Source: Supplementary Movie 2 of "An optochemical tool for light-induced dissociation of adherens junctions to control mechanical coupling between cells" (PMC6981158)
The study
The authors build a chemical and light-based tool to manipulate adherens junctions, the cadherin-catenin contacts between epithelial cells. A431 human epidermoid carcinoma cells knocked out for α-catenin coexpress a tailless E-cadherin carrying a Halo tag and a truncated α-catenin carrying a SNAP tag. The small molecule Ha-pl-BG is designed to link the two tags, and near-UV or 405 nm light is designed to cut that linker.

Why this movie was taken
It applies the tool to a whole cell layer. Cells were seeded at high density in a glass bottom dish and filmed in phase contrast, so there is no fluorescent marker; bright halos come from light diffracted at cell edges. Bright, spherical cells are loosely attached on top of the adherent layer. Single panel. The printed clock (h:min) runs from -01:00 h to 08:15 h, about 5 min per frame. Ha-pl-BG is added at 00:00 h. At about 04:10 h one area, marked by a white rectangle according to the legend, is scanned with a 405 nm laser. Scale bar 200 µm.

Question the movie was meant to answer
Does the appearance of the cell layer change during the recording, and if so when, how and in which parts of the field?

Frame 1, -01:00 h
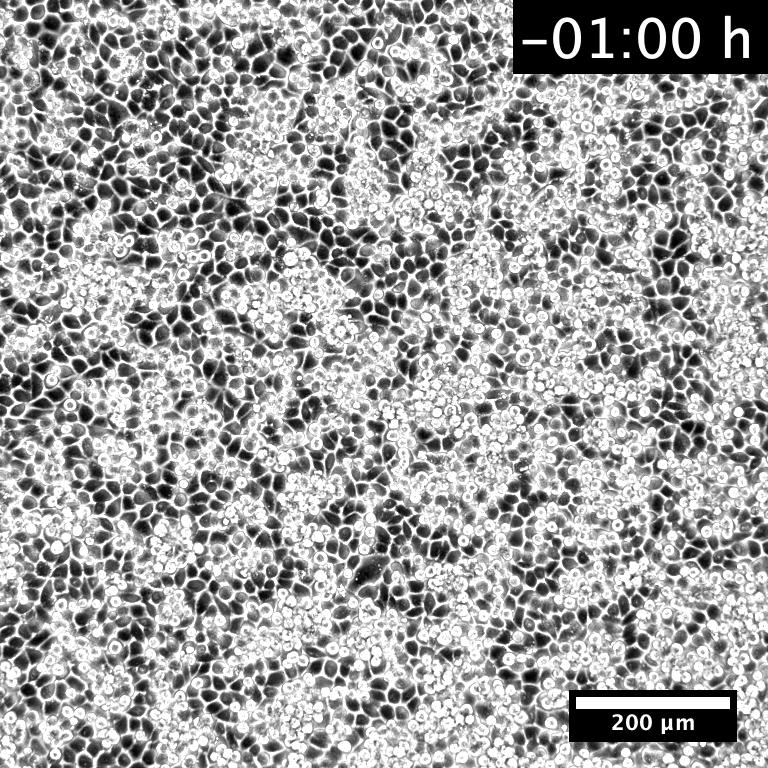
These A431 carcinoma cells form a crowded layer whose adherens junctions have been split in two. Normally E-cadherin binds its counterpart on the neighbouring cell, while its tail, through β-catenin, recruits α-catenin, which grips actin. That link lets contacts strengthen, spread and carry tension across an epithelium. Here the cadherin has no tail and native α-catenin is missing, so the Halo-tagged cadherin should hold neighbours only weakly until Ha-pl-BG couples it to the SNAP-tagged, actin-binding α-catenin fragment. The experiment asks whether that single molecular bridge is enough to make the layer cohere, and whether cutting it with light undoes the effect locally.

One hour before the linker, the cells are packed but poorly joined. Each adherent cell is outlined by a thick, bright halo, which in phase contrast implies steep, rounded edges rather than flanks pressed flat together; narrow clefts probably separate many of them. Numerous spherical cells sit in clusters on top, probably because the substrate is full and they have neither spread nor integrated, though some could be dividing or dying. This state extends throughout the field, so the layer offers a fairly uniform baseline, although the overlying cells hide parts of it. Phase contrast cannot show the junction proteins themselves.

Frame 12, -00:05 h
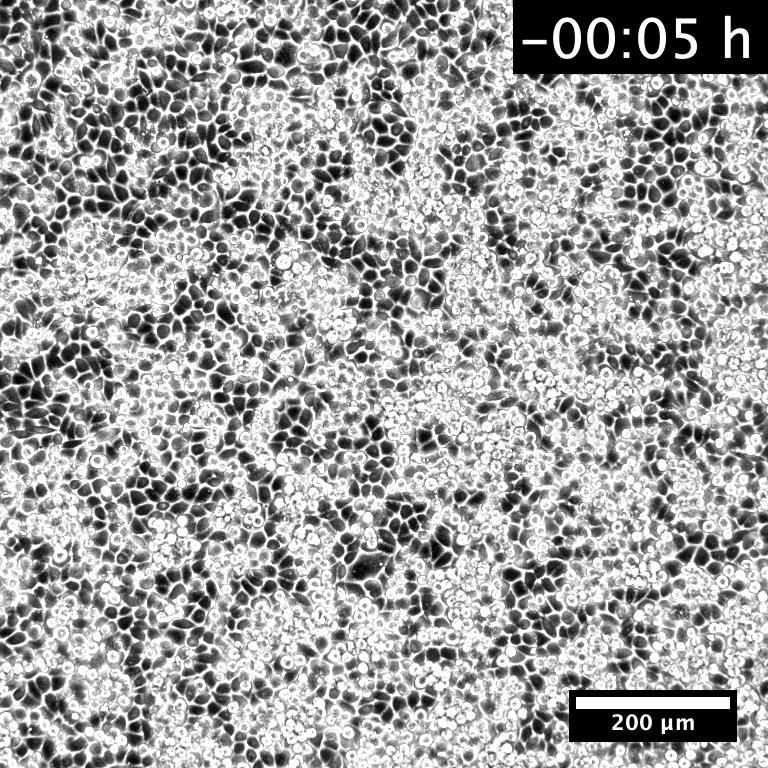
Without the linker the layer stays restless but does not become more cohesive. Over 55 minutes the adherent cells change shape and shift against their neighbours, yet thick, bright halos still outline them throughout the field, so their edges probably remain rounded and poorly pressed together. An unusually large, spread cell in the lower part of the layer keeps roughly its place, which argues that this is local shuffling rather than the whole sheet flowing. Such movement fits cells whose actin-driven protrusions still work but whose contacts cannot couple to actin, although phase contrast cannot show that coupling.

The loose spherical cells also move, and in places gather into somewhat denser patches, covering some adherent cells and exposing others. They may be rolling or being nudged by the motile cells below, or sticking weakly to each other. Crowding and time alone have therefore not smoothed the layer, a useful control for the addition of Ha-pl-BG five minutes from now.

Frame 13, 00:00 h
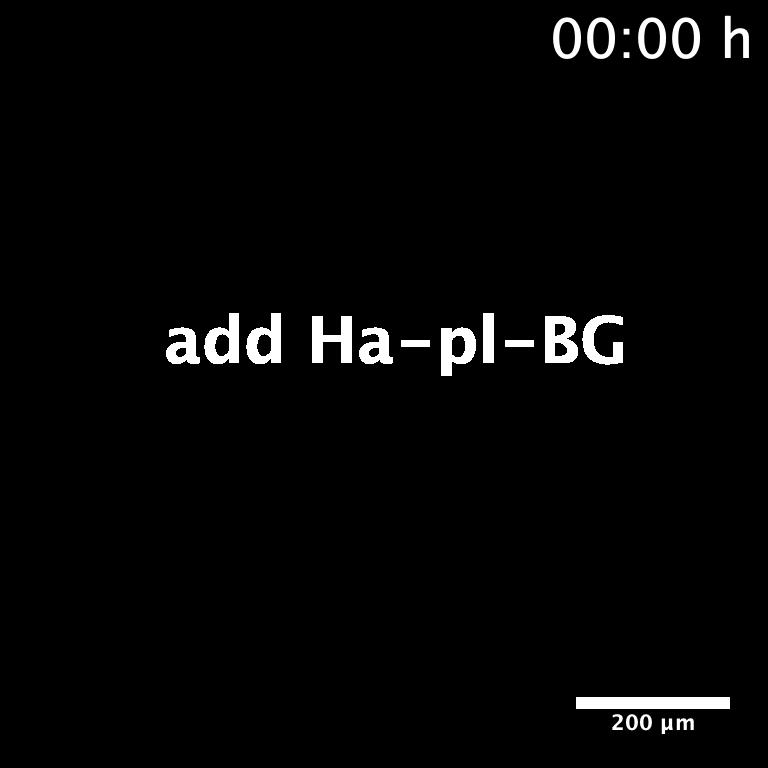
The cells now receive Ha-pl-BG, but this frame is only a title card marking the addition, so it shows nothing of how they respond. The last view of the layer, five minutes earlier, remains the baseline: halo-edged adherent cells beneath many loose spherical ones.

By design, the linker must enter the cytoplasm, where its haloalkane end bonds covalently to the Halo tag on E-cadherin and its benzylguanine end to the SNAP tag on the α-catenin fragment. In other cells such tag reactions generally take minutes. Flattening of contacts would probably lag behind, because the coupled cadherins must still engage actin, cluster and draw neighbouring membranes together. Too much linker could instead cap each tag separately and form few bridges. Adding liquid may also shift the loose cells, so the better test of coupling is whether the adherent cells' halos thin progressively.

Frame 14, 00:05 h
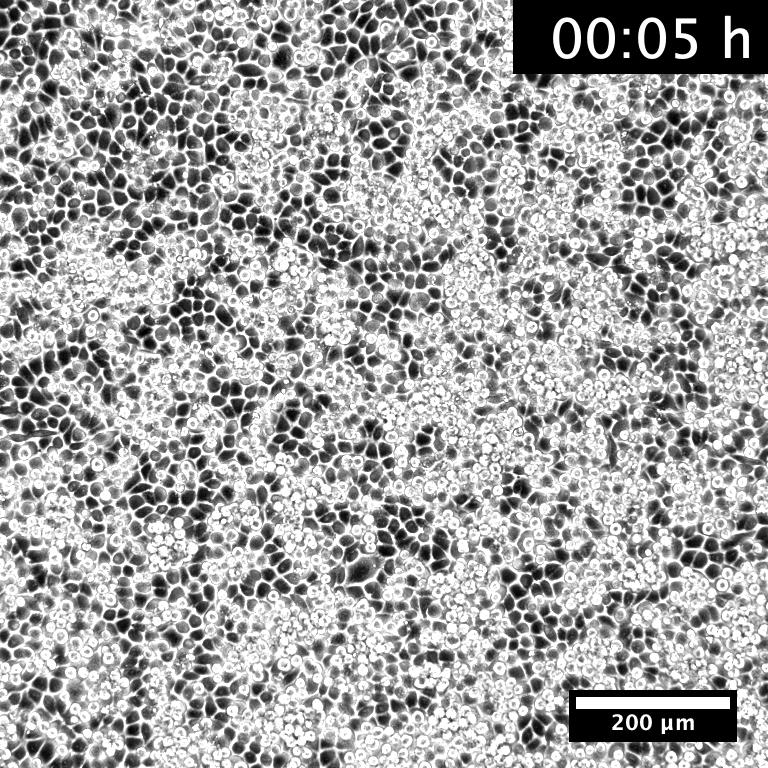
Five minutes after Ha-pl-BG was added, the layer still looks uncoupled. Thick, bright halos continue to outline the adherent cells wherever they are exposed, so their flanks probably remain rounded and poorly pressed together. Loose spherical cells still lie over them in dense clusters. The large spread cell in the lower part of the layer is still there among its small neighbours, so adding the linker has neither detached the adherent cells nor visibly disrupted the sheet.

This says little about the chemistry. Some linker may already have entered cells and joined cadherin to the α-catenin fragment, but phase contrast detects only the later change in cell shape, once coupled cadherins engage actin and draw membranes together. Slow entry or few completed bridges would look the same. The frame therefore serves as a starting point after addition: any later thinning of the halos cannot be put down to an immediate disturbance from adding liquid.

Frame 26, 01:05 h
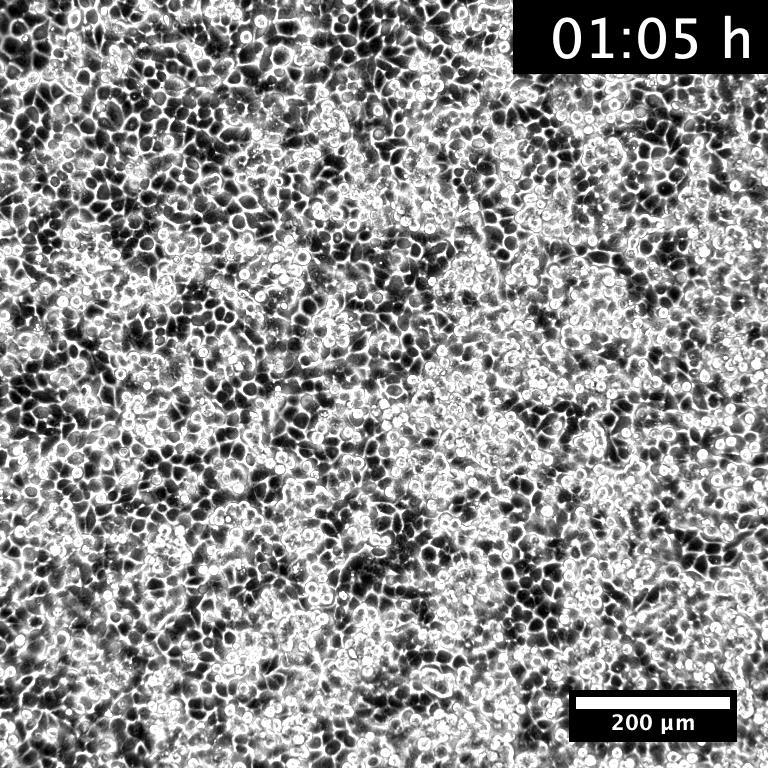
Within about an hour of receiving Ha-pl-BG, the cells begin to cohere. Halos between adherent cells thin or break up in patches across the field, most clearly from about 35 to 45 minutes onward, so neighbours are probably flattening their flanks together and closing the clefts. The large spread cell in the lower part of the layer darkens and its outline becomes hard to separate from those around it. Many other cells keep bright rims, so the response is partial and uneven.

The overlying cells change too: fewer stand out as separate bright spheres, and some clusters now share a continuous outline, as cells do when they compact against each other. Some may also be spreading onto the layer below.

The gradual onset fits linked cadherins engaging actin and enlarging contacts after the chemistry itself. A slight focus drift could soften halos, but would not readily explain the merging clusters. The earlier hour without linker showed shuffling but no such thinning.

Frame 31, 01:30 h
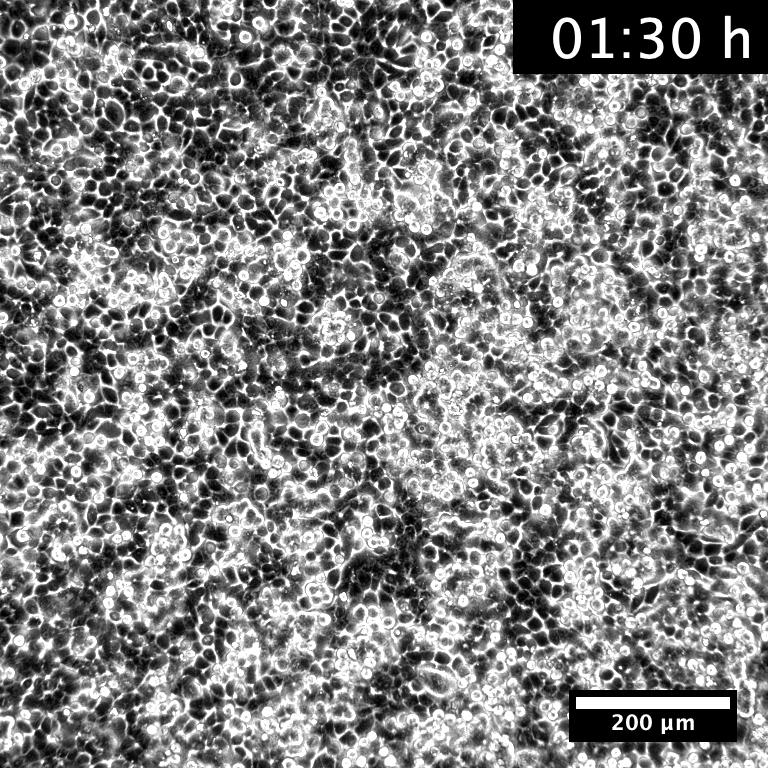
The cells keep tightening their contacts, and the cohesion that began in patches now reaches more of the layer. Over these 25 minutes the halos between adherent cells thin steadily rather than in one step, and in the left half and around the centre many rims shrink to fine or broken lines, so more neighbours are probably pressing their flanks together. This gradual spread fits a contact that builds on itself: linked cadherins hold to actin, bring more membrane within reach, and let more cadherins pair. Uneven linker uptake or tag expression could explain why some neighbours still have bright rims.

The overlying cells lag. Some clusters have lost distinct spheres and merge into the texture below, probably by compacting or spreading, but dense groups persist, especially right of centre. Many remaining spheres are still sharp, which argues against general blurring, although a small focus shift between the two levels could exaggerate the thinning.

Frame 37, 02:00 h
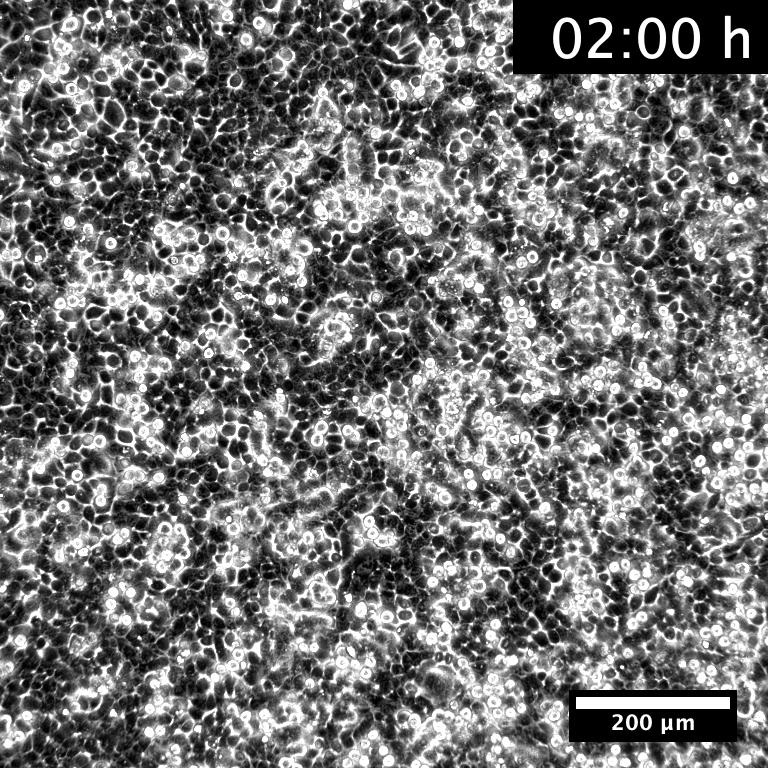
The cells extend their cohesion from scattered groups into larger, joined areas. In the upper left and around the centre, neighbours that still had separate bright rims at 01:30 now lie in dark patches crossed only by fine lines, and these patches widen gradually and begin to merge. Similar patches now appear right of centre, so that side seems to be late rather than unresponsive. A cell held on several sides probably loses its remaining free, rounded edges as each contact lengthens, which would explain growth outward from already flattened groups, though patchy linker uptake could also set the order.

Many overlying clusters shrink or break into smaller groups, probably as some cells compact or join the layer. The spheres that remain stay sharp and bright, which again argues against lost focus; they may be dividing, dying or simply unable to find space. Thick rims persist around many cells, so the sheet is still incomplete.

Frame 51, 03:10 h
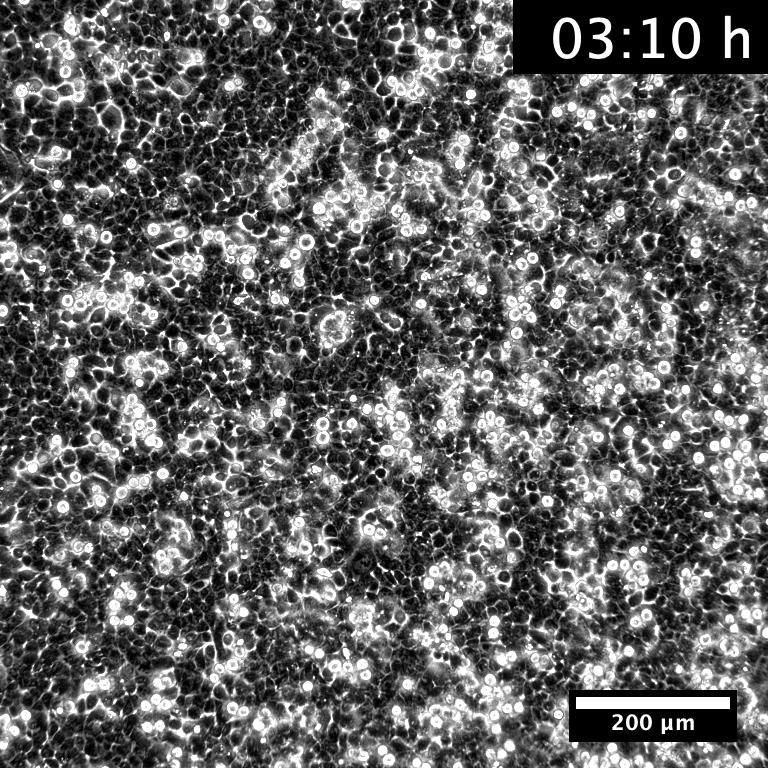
The cells now form a largely continuous sheet, with the remaining gaps in cohesion becoming islands within it. Over 70 minutes the dark, finely lined patches keep widening and joining, but the pace slackens: about 70% of the halo brightness lost in this interval goes in its first 40 minutes. The gain is plain in the lower left, where many thick-rimmed cells at 02:00 become a mosaic of small, closely fitted polygons. Such shapes suggest that neighbours share straight contacts under tension, as expected if linked cadherins pull on actin from both sides, though tension is not measured here. The right side follows too, supporting the idea that it was late rather than unresponsive.

Many overlying clusters shrink and lose their diffuse glow, so some of their cells have probably compacted or squeezed into the layer, which would also pack it more tightly. Spheres that stay out remain sharp, single or in small groups. A few larger cells in the upper left keep bright rims, perhaps because they carry too little of one tagged protein.

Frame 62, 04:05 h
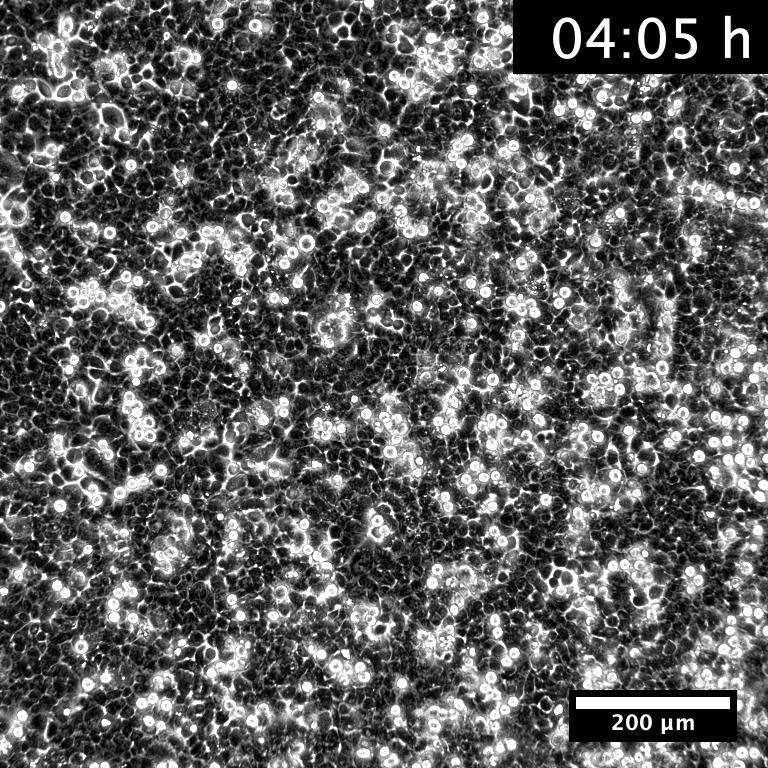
The cells hold the cohesion they have built and extend it only slightly, so the response has all but reached a plateau. Over 55 minutes the finely lined mosaic persists on both sides of the field and still spreads a little right of centre. The upper left gains nothing: some rimmed cells settle there, others keep their rims, and at the left edge a few cells regain thick rims, one of them rounding up. So even the coupled layer has places where contacts loosen again, perhaps around dividing cells or cells that carry few bridges.

Slowing would be expected if most available tag pairs are already bridged and most neighbours have used up their free edges. Because both tags bind covalently, the coupling should last until the linker is cut or the proteins turn over.

Many single spheres stay almost in place, and the layer as a whole rearranges at about half the pace it did before the linker, so the sheet beneath them is fairly quiet. Clusters and a few thick-rimmed cells remain, so integration is incomplete. This nearly steady layer is the baseline for the coming local light exposure.

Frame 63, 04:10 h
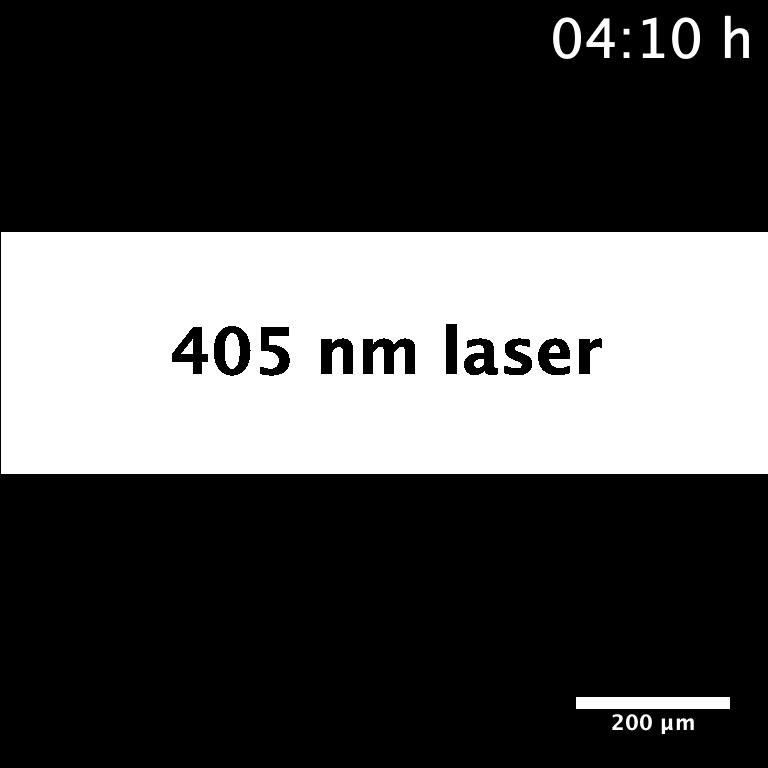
The cells in a band across the middle of the layer, roughly 300 µm deep and spanning the full width of the field, are now marked for 405 nm light. This frame is only a title card, so it does not show how they respond. Five minutes earlier this band held much the same mix as the rest of the sheet: finely lined mosaic, some thick-rimmed cells and overlying clusters. The cells above and below it can therefore serve as controls with the same linker and age.

By design, light splits the linker and frees E-cadherin from the actin-binding α-catenin fragment. The cut tags should stay capped, so only newly made or still-empty tags could be bridged again. If cohesion depends on that bridge, actomyosin tension should pull neighbours apart and bright rims should return inside the band alone. Light damage would also be local, so blebbing or death would point to injury instead.

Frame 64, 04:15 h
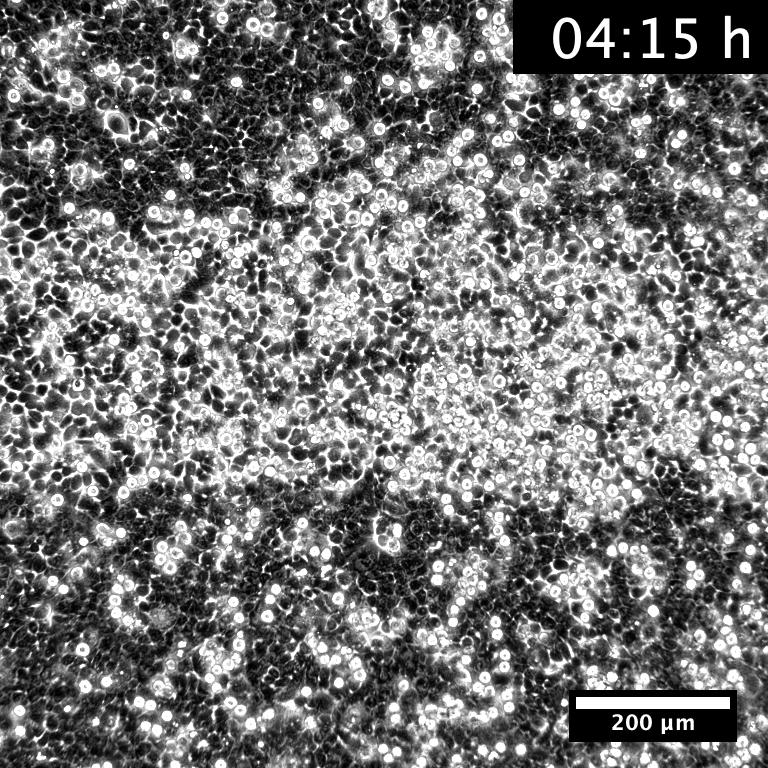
The cells in the illuminated band lose their tight contacts between the last view of the intact sheet and this one, ten minutes apart by the printed clock. Thick, bright rims again surround cells that had been part of the finely lined mosaic, across the full width of the band, so neighbours have probably rounded their flanks and reopened narrow clefts. Above and below, cells with the same linker and age keep their fine outlines, which argues against a focus change or general decay.

Cutting the linker should free many cadherins from actin at once, and existing cortical tension could then round the cells without new synthesis. In a companion movie, a contact scanned at 405 nm loses α-catenin within about 20 s and opens within 2 min. The exact speed is less sure here, because cells far from the light have also rearranged as much as they usually do in well over an hour. Either more time passed than the clock shows, or the exposure disturbed the whole sheet.

At upper left the rims reach about 25 µm past the marked edge, and overlying spheres there have moved roughly 10 to 20 µm away from the band. Freed cells may be spreading outward, or the cut sheet recoiling, though scattered light could add. The lower edge overshoots similarly. More distinct spheres crowd the band, probably as compacted clusters loosen. Most adherent cells stay attached without obvious widespread blebbing, favouring uncoupling over gross injury.

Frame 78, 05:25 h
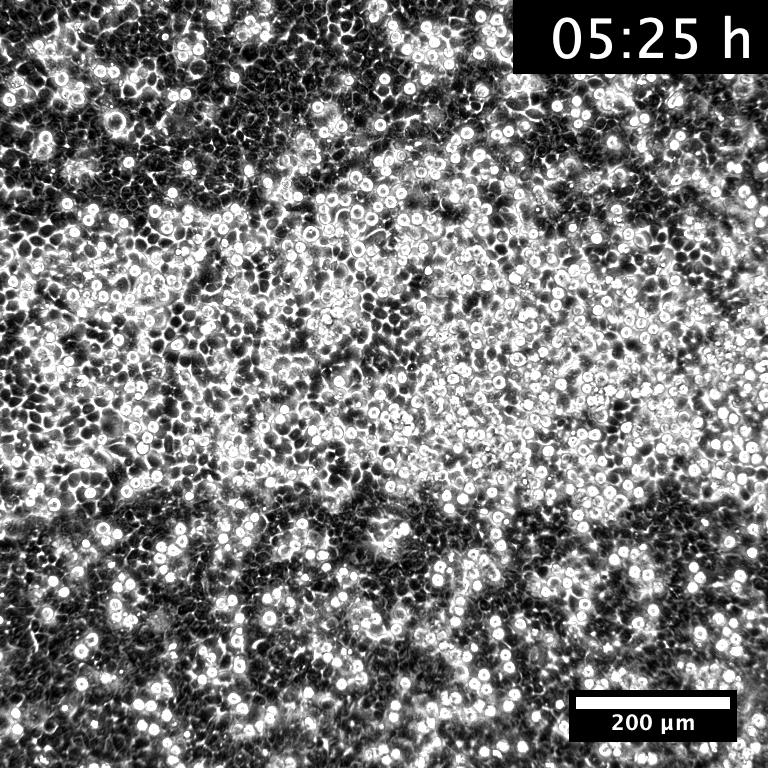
The cells in the illuminated band stay uncoupled for the next 70 minutes: thick rims persist across its full width, with only a slight further brightening and no return of the fine mosaic. The loss was therefore nearly complete by 04:15. For comparison, some patches after linker addition were already flattening within an hour. This lack of recovery fits cut tags staying capped, though too few new tags or too little free linker could also explain it.

The freed cells remain active. They change shape and shift against neighbours, and near the centre overlying spheres part to expose thick-rimmed adherent cells. Yet they rearrange no faster than the coupled sheet beside them, and at only about half the pace of the layer before linker. Losing tight contacts has thus not brought back the early restlessness, perhaps because that also reflected cells still settling on the dish, or because light slowed them. Such movement, without widespread detachment, still weakens the case for gross light injury.

Outside, the cells keep their tight contacts, although slightly more spheres stand out there. The rims beyond the upper edge do not thin again. Left of centre the thick-rimmed zone advances by about 15 µm, while the rest of the border stays within a few micrometres.

